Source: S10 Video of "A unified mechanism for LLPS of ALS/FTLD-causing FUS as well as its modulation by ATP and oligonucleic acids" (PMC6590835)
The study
The authors use NMR and differential interference contrast (DIC) microscopy to ask what drives liquid-liquid phase separation of the RNA-binding protein FUS, and whether ATP and short nucleic acids affect it. They test full-length FUS and dissected fragments as purified, tag-free recombinant proteins in solution.

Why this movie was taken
It is one condition from a series in which RNA or single-stranded DNA is added to a FUS fragment at different molar ratios. The sample is the C-terminal domain (CTD, residues 371-526: two Arg/Gly-rich disordered regions flanking a zinc finger), with the zinc finger folded (zinc added), mixed 1:1 with T24, a 24-base all-T single-stranded DNA. General imaging conditions: 20 µM protein, 5 mM sodium phosphate pH 6.0, 1 mM MgCl2, 25 °C. There are no cells and no fluorescent markers; the grey image is DIC contrast. Single panel with black bars at the sides. No clock or scale bar is visible in the frames supplied; frame interval and pixel size are not stated.

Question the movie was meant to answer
What does the protein solution look like with T24 at this ratio: uniform or containing separate bodies, and if so, of what number, size, shape and motion?

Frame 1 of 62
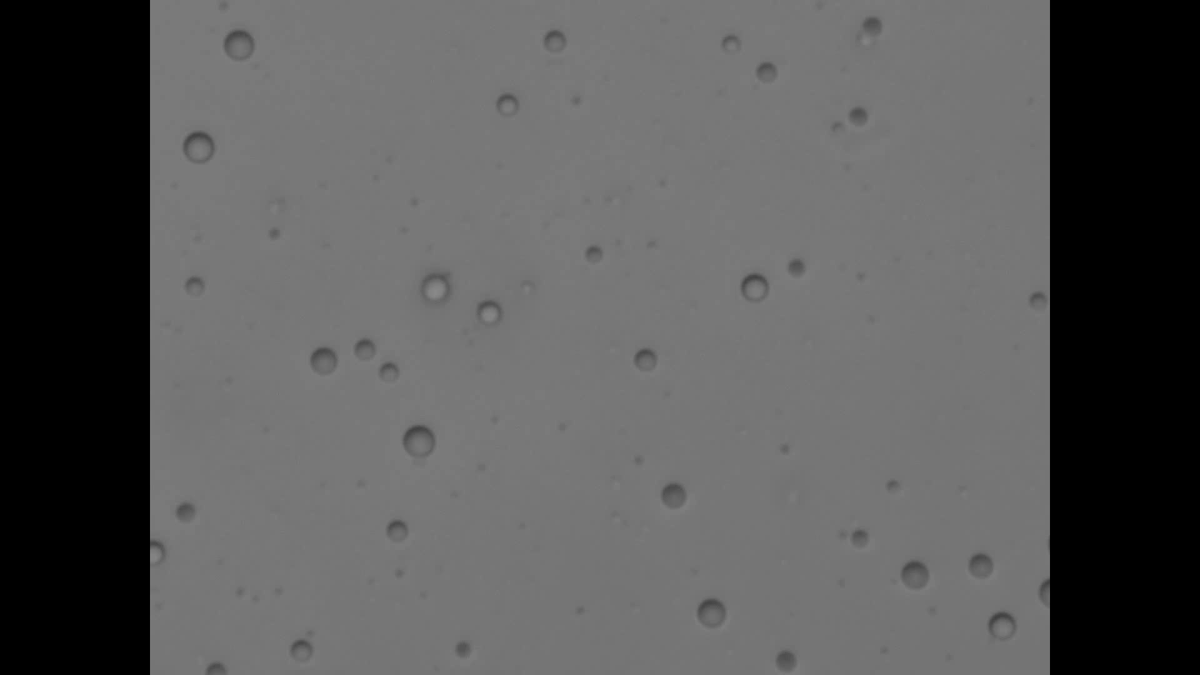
The FUS CTD and T24 have already separated into two phases: a protein-poor solution and dozens of discrete, round bodies, with many fainter specks that are probably smaller or out-of-focus ones. DIC contrast comes from differences in refractive index, so the bodies are probably dense in protein and DNA, although nothing here identifies their contents.

The CTD has two flexible Arg/Gly-rich arms around a zinc-held finger. Its many arginines are positively charged at pH 6, while T24 carries a negative phosphate at nearly every link. One DNA strand can therefore bridge several CTD chains, and each chain can hold several strands; arginine stacking on thymine bases probably adds to this. In other Arg-rich protein–nucleic acid mixtures, such multivalent networks condense near charge balance and dissolve again when nucleic acid is in excess. The 1:1 mixture tests where this pair lies on that curve.

The smooth, circular outlines suggest that surface tension shapes the bodies, as expected for liquid droplets rather than branched aggregates. Their range of sizes fits growth by fusion, by uptake of dissolved molecules, or by both. A still frame cannot separate fluid droplets from round bodies that have since gelled; motion, and relaxation after any contact, would help decide.

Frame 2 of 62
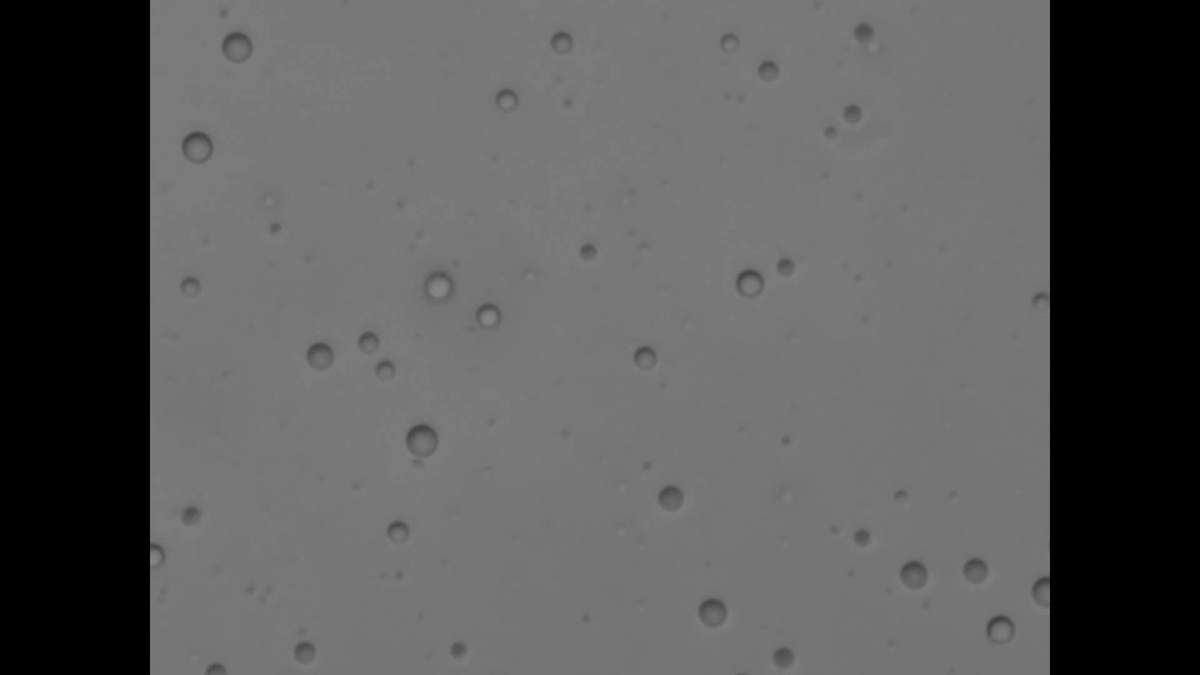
The droplets are diffusing freely in the solution, not stuck to the glass or to each other. Neighbours shift in different directions: of the close trio left of centre, two move one way and one another, so bulk flow cannot account for it. Thermal collisions with solvent molecules probably do. The biggest droplets barely move while many of the smaller ones travel further, which fits Brownian motion, where drag rises with radius, though one step is a small sample. A small droplet changes from a pale ring to a dark spot, probably by drifting along the focal axis.

No droplets visibly merge, and the resolvable ones keep their number, size and round outline. The CTD–T24 dense phase therefore looks stable over this interval, with neither dissolution nor evident growth. Free movement shows that the droplets are suspended but says nothing about how fluid their interiors are; a gelled sphere would diffuse in the same way.

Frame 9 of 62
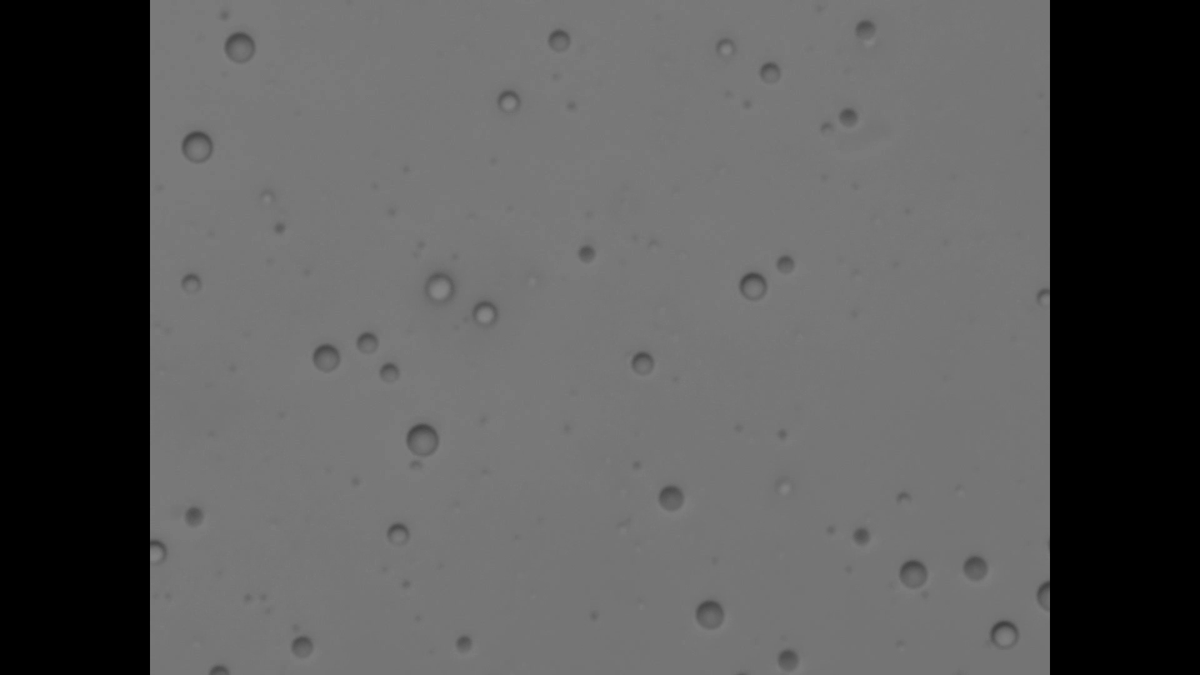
The dense CTD–T24 droplets keep wandering without visibly growing or dissolving. The resolvable droplets persist with unchanged sizes and round outlines, so the two phases look close to balance over this interval; slow exchange of molecules between them would be invisible in DIC.

The droplets travel about as far over these seven frame steps as they did in the single step from frame 1 to 2. That first step therefore probably spanned about seven times as much time as one of these, so the slower-looking motion is not a change in the droplets. Directions differ, supporting Brownian motion over flow. Size predicts displacement only loosely: the largest member of the close trio moves further than its two smaller neighbours, as chance can produce over so few steps, while the very largest droplets still hardly shift.

A tiny droplet stays just beside one of the largest without merging. It is probably at a different depth, though a barrier to fusion cannot be excluded. At the top right, a pale speck comes to overlap the rim of a darker droplet but still shows as a separate pale spot, so it has not been absorbed. No clear contact and relaxation occurs, so the droplets' internal fluidity remains untested.

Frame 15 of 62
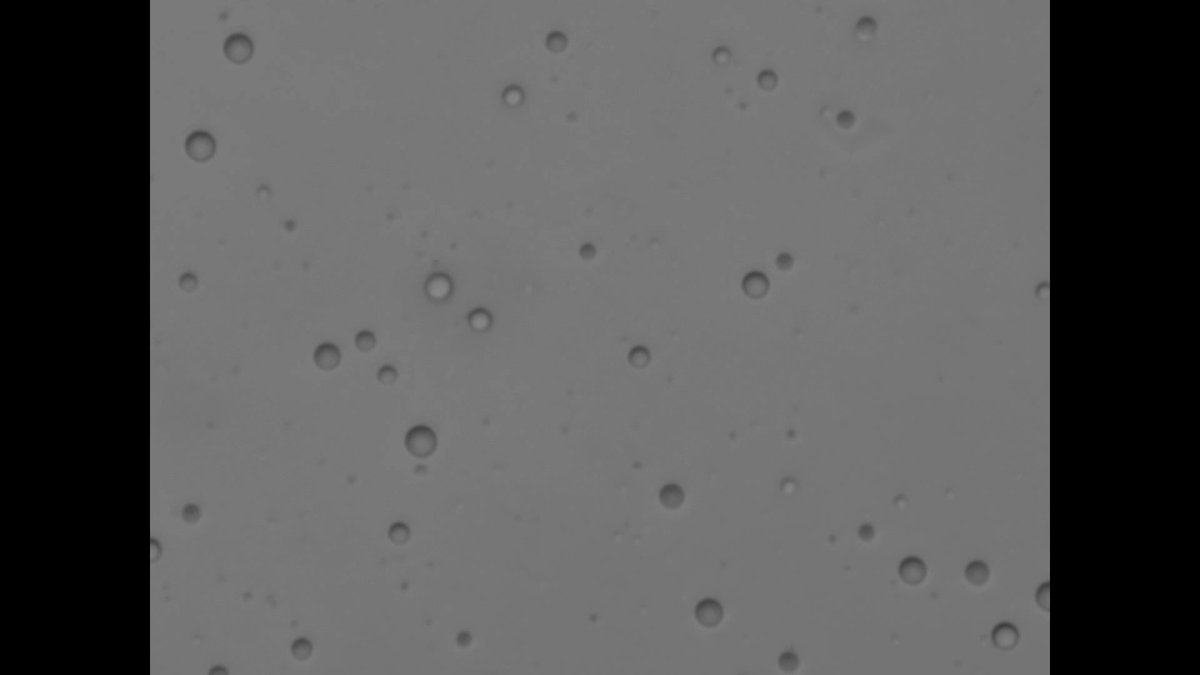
The CTD–T24 droplets remain a stable suspension: none of the resolvable ones visibly fuses, dissolves or changes size. Small droplets persist beside large ones, so ripening, in which small droplets lose molecules to larger ones, is too slow to detect here.

Size now predicts movement more clearly than over the last interval. The largest droplets hardly shift, several mid-sized ones move by roughly a third of their diameter, and one of the tiny ones moves further still. Directions differ across the field, as expected for Brownian motion.

Proximity alone does not lead to fusion. The tiny droplet beside one of the largest slides along its edge but stays separate, and a pale speck at the upper right moves partway around its darker neighbour without being absorbed. Differences in depth remain the simplest explanation, though surface charge could also hinder contact. Pale-centred and dark droplets probably lie at different focal depths. Without a confirmed collision, internal fluidity is still untested.

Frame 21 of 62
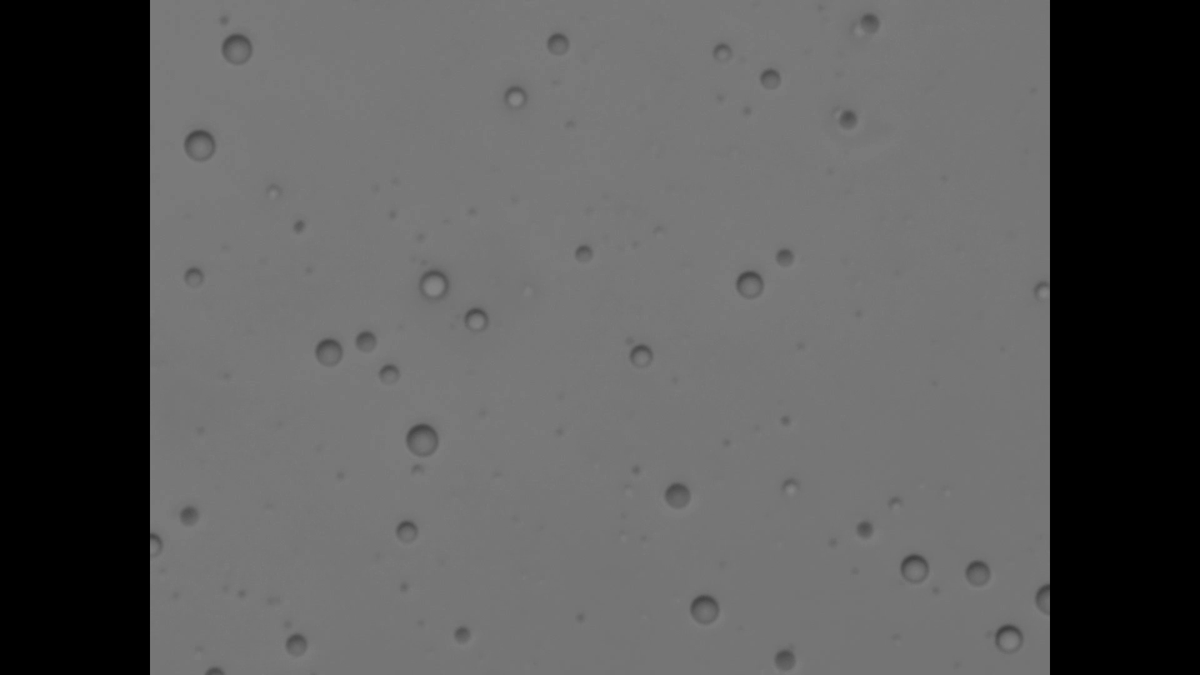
The CTD–T24 droplets remain a stable, mobile suspension: the resolvable ones keep their number, size and round outline, with no visible fusion or dissolution. At the top right, a pale speck that overlapped its darker neighbour's outline has swung round to the opposite side and now lies at the rim, still touching it but distinct. It has kept its own pale, out-of-focus appearance beside a dark neighbour while their outlines overlapped, so the two are probably passing at different depths, and absorption becomes a less safe reading of such overlaps. A second speck just below has moved right up to its darker neighbour, but the two remain distinguishable.

Small droplets again move furthest. Size alone may not explain the near-stillness of the three largest, because a pale-centred droplet almost as big shifts by about a fifth of its diameter. Diffusion varies only inversely with radius, so the still ones may also have settled near the glass, where drag is higher, although chance remains possible. Internal fluidity is still untested.

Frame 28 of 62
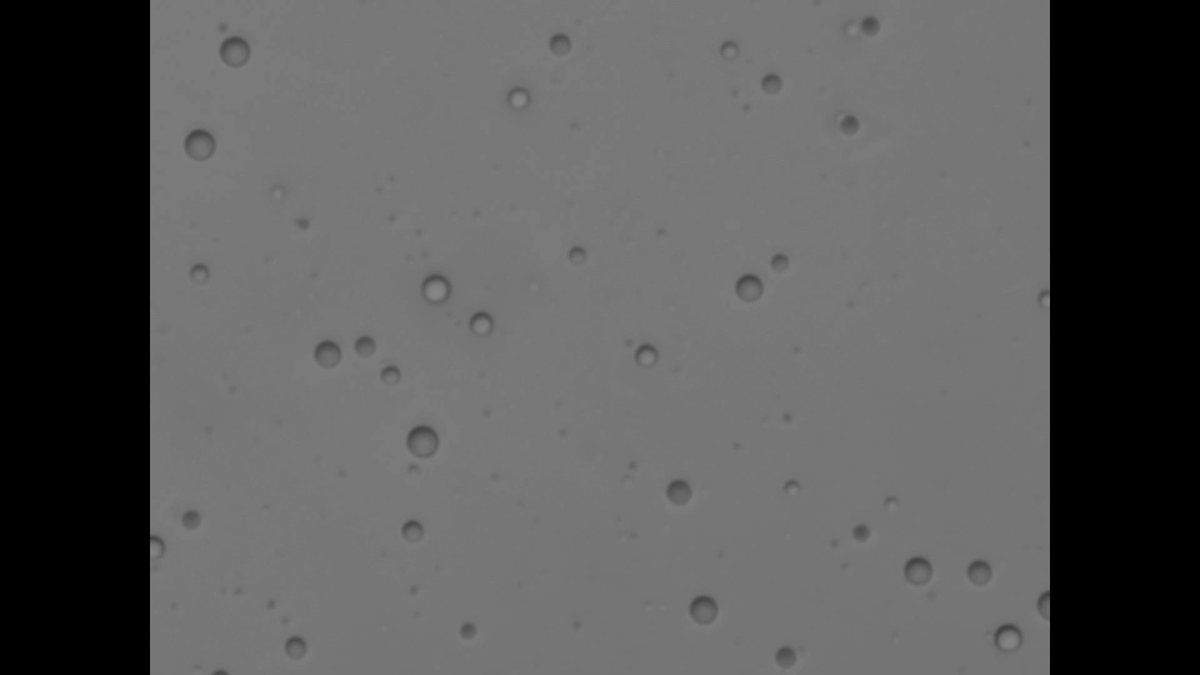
The CTD–T24 suspension continues unchanged: the resolvable droplets keep their number, size and round outline, and small ones persist beside large ones, so neither coarsening nor dissolution is detectable. The pale speck at the top right has moved further from its darker neighbour, which supports the reading that they passed at different depths. Just below, the other speck still overlaps its neighbour's rim without merging. Toward the lower left, two of the smallest specks drift together until, by frame 26, they form a single darker spot that lasts to frame 28; this could be fusion or one lying above the other.

Droplets also wander in depth: a small one near the centre goes from mostly dark to pale-centred as it moves sideways by about a third of its diameter. Among mid-sized and large droplets, several pale-centred ones shift more than dark ones of similar size. This weakly favours the idea that the quiet droplets lie nearer the glass, where drag is higher, but a pale-centred droplet at the lower right hardly moves, so chance remains possible. Without a contact followed by relaxation, internal fluidity is still untested.

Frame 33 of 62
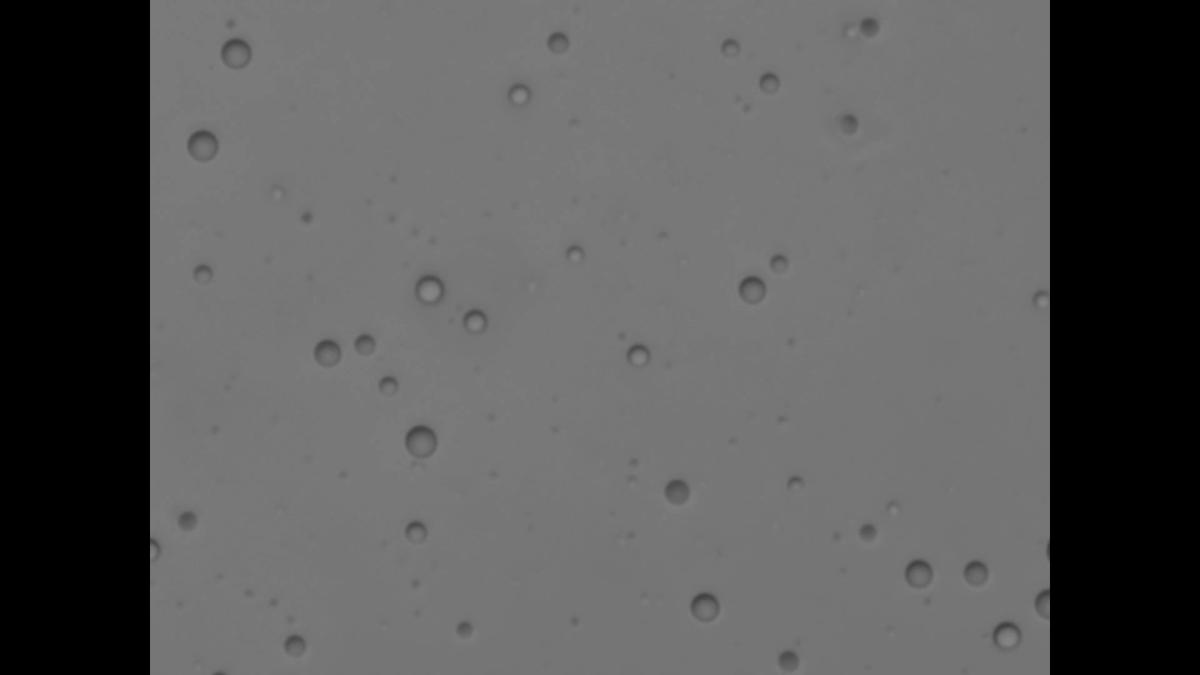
The CTD–T24 mixture is still at a plateau: droplets diffuse, but none of the clearly resolved ones grows, dissolves or loses its round outline. The two tiny specks that had become one spot toward the lower left come apart again by frame 30, so they had not fused; by frame 33 they overlap once more. In the close trio, the smallest member moves about half its diameter away while the other two stay put, so this spacing is not held by any attachment.

At the upper right, the pale speck at the rim of its darker neighbour has moved far enough across it that the two can hardly be told apart. The neighbour does not clearly enlarge, so this is not a confirmed fusion; the speck may simply lie above or below it.

Three pale-centred droplets near the middle shift left by roughly a quarter of their diameters, while large dark ones barely move. A weak local current at that depth could contribute, which qualifies the earlier dismissal of flow, but other pale-centred droplets stay still or move differently. Independent Brownian steps, with more drag near the glass, remain plausible. Internal fluidity is still untested.

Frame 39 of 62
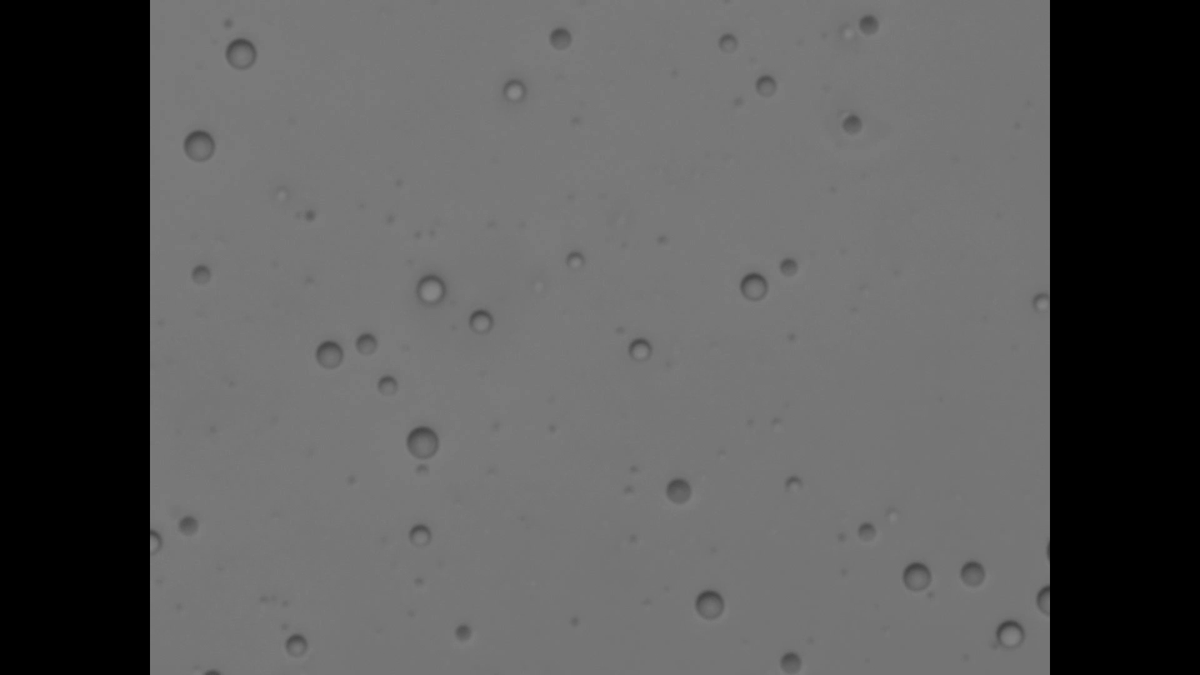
The CTD–T24 droplets remain a stable suspension: the clearly resolved ones keep their size and round outline, and neither fusion nor dissolution is visible. A pale speck can again be made out at the rim of the darker droplet at the upper right, so its earlier disappearance was probably overlap in depth, not absorption. The tiny droplet below one of the largest turns from faint and pale to darker and sits slightly further off, which fits independent movement in depth.

The pale-centred droplets near the middle do not continue their leftward shift: one now moves right, one moves toward the top of the field and the largest hardly moves. This weakens the idea of a steady local current. Two of the largest dark droplets, at the upper left, shift in opposite directions by about an eighth to a sixth of their diameters, so they are not anchored, though drag near the glass could still slow them. Internal fluidity remains untested.

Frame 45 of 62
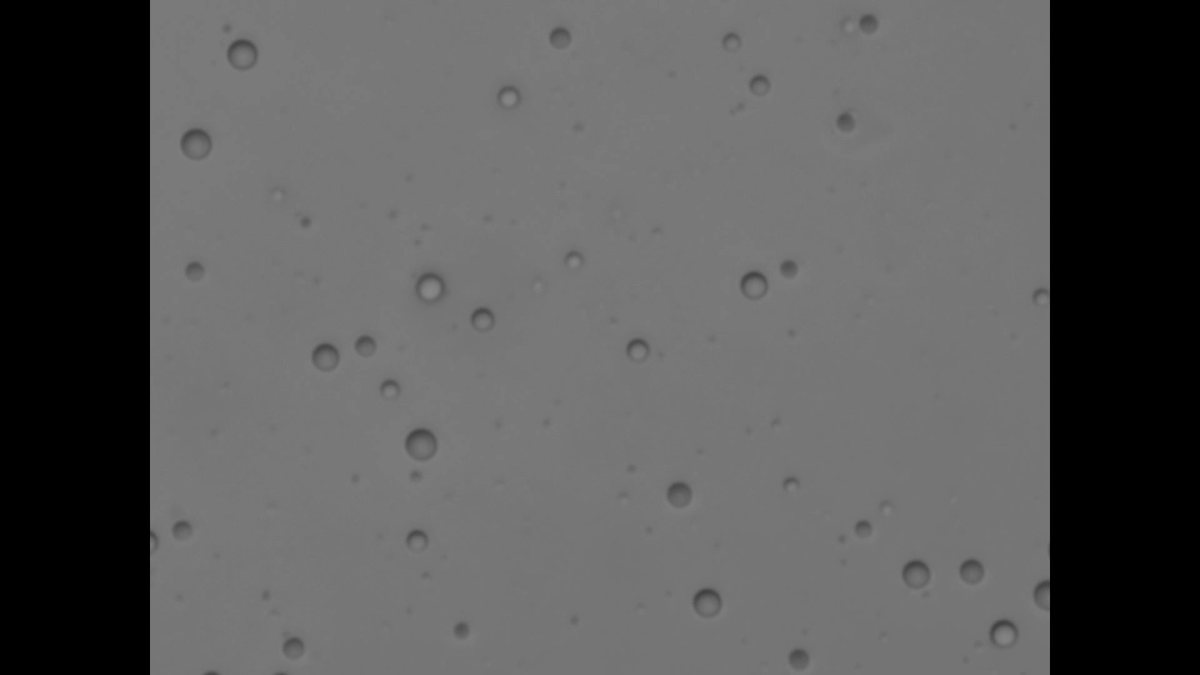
The CTD–T24 droplets remain a stable suspension: the clearly resolved ones keep their size and round outline, and none visibly fuses or dissolves. The tiny droplet below one of the largest now sits clearly further from its rim, so long proximity led to neither capture nor attachment. The smallest member of the close trio changes from mostly dark to pale-centred while moving only slightly sideways, probably by drifting in depth. At the upper right, the pale speck travels round the top of its darker neighbour's rim to the other side, overlapping it but remaining visible, so it is neither held at one spot nor absorbed.

The pale-centred droplet at the lower right, almost still earlier, shifts by about a fifth of its diameter, whereas a similar one left of centre barely moves. Such reversals suggest that brief stillness is weak evidence of extra drag near the glass. More droplets move left than right, so a slight shared drift may underlie their Brownian motion, although neighbours still diverge. Internal fluidity remains untested.

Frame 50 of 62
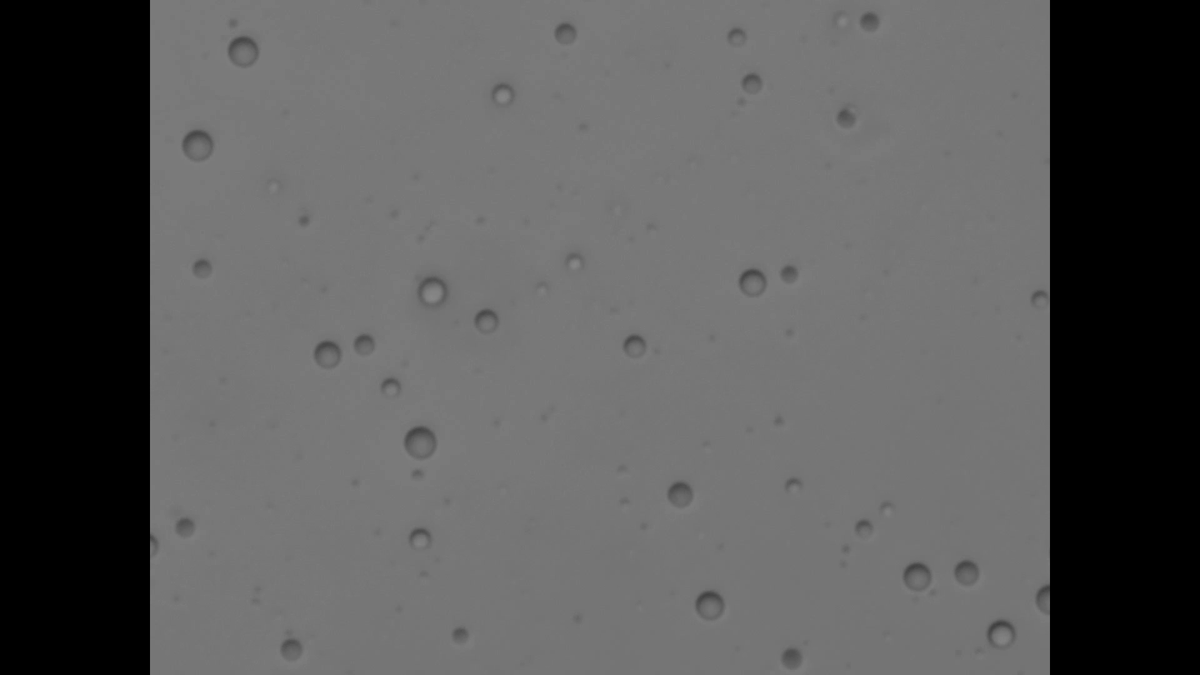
The CTD–T24 droplets remain a stable suspension: the clearly resolved ones keep their size and round outline, and none visibly fuses or dissolves. The leftward bias noted last time does not persist. Movements are now mixed: the small dark droplet at the far left shifts right by about a third of its diameter, while one near the top right and one at the bottom edge shift left by similar fractions. This favours independent Brownian motion over a lasting shared drift.

At the upper right, the pale speck stays on the far side of its darker neighbour's rim, overlapping it but still visible, as expected if the two lie at different depths. Two large dark droplets at the lower right draw closer, narrowing their gap by roughly a quarter, but do not touch. Encounters between large droplets are probably rare at this spacing, which by itself could explain the lack of coarsening. Internal fluidity remains untested.

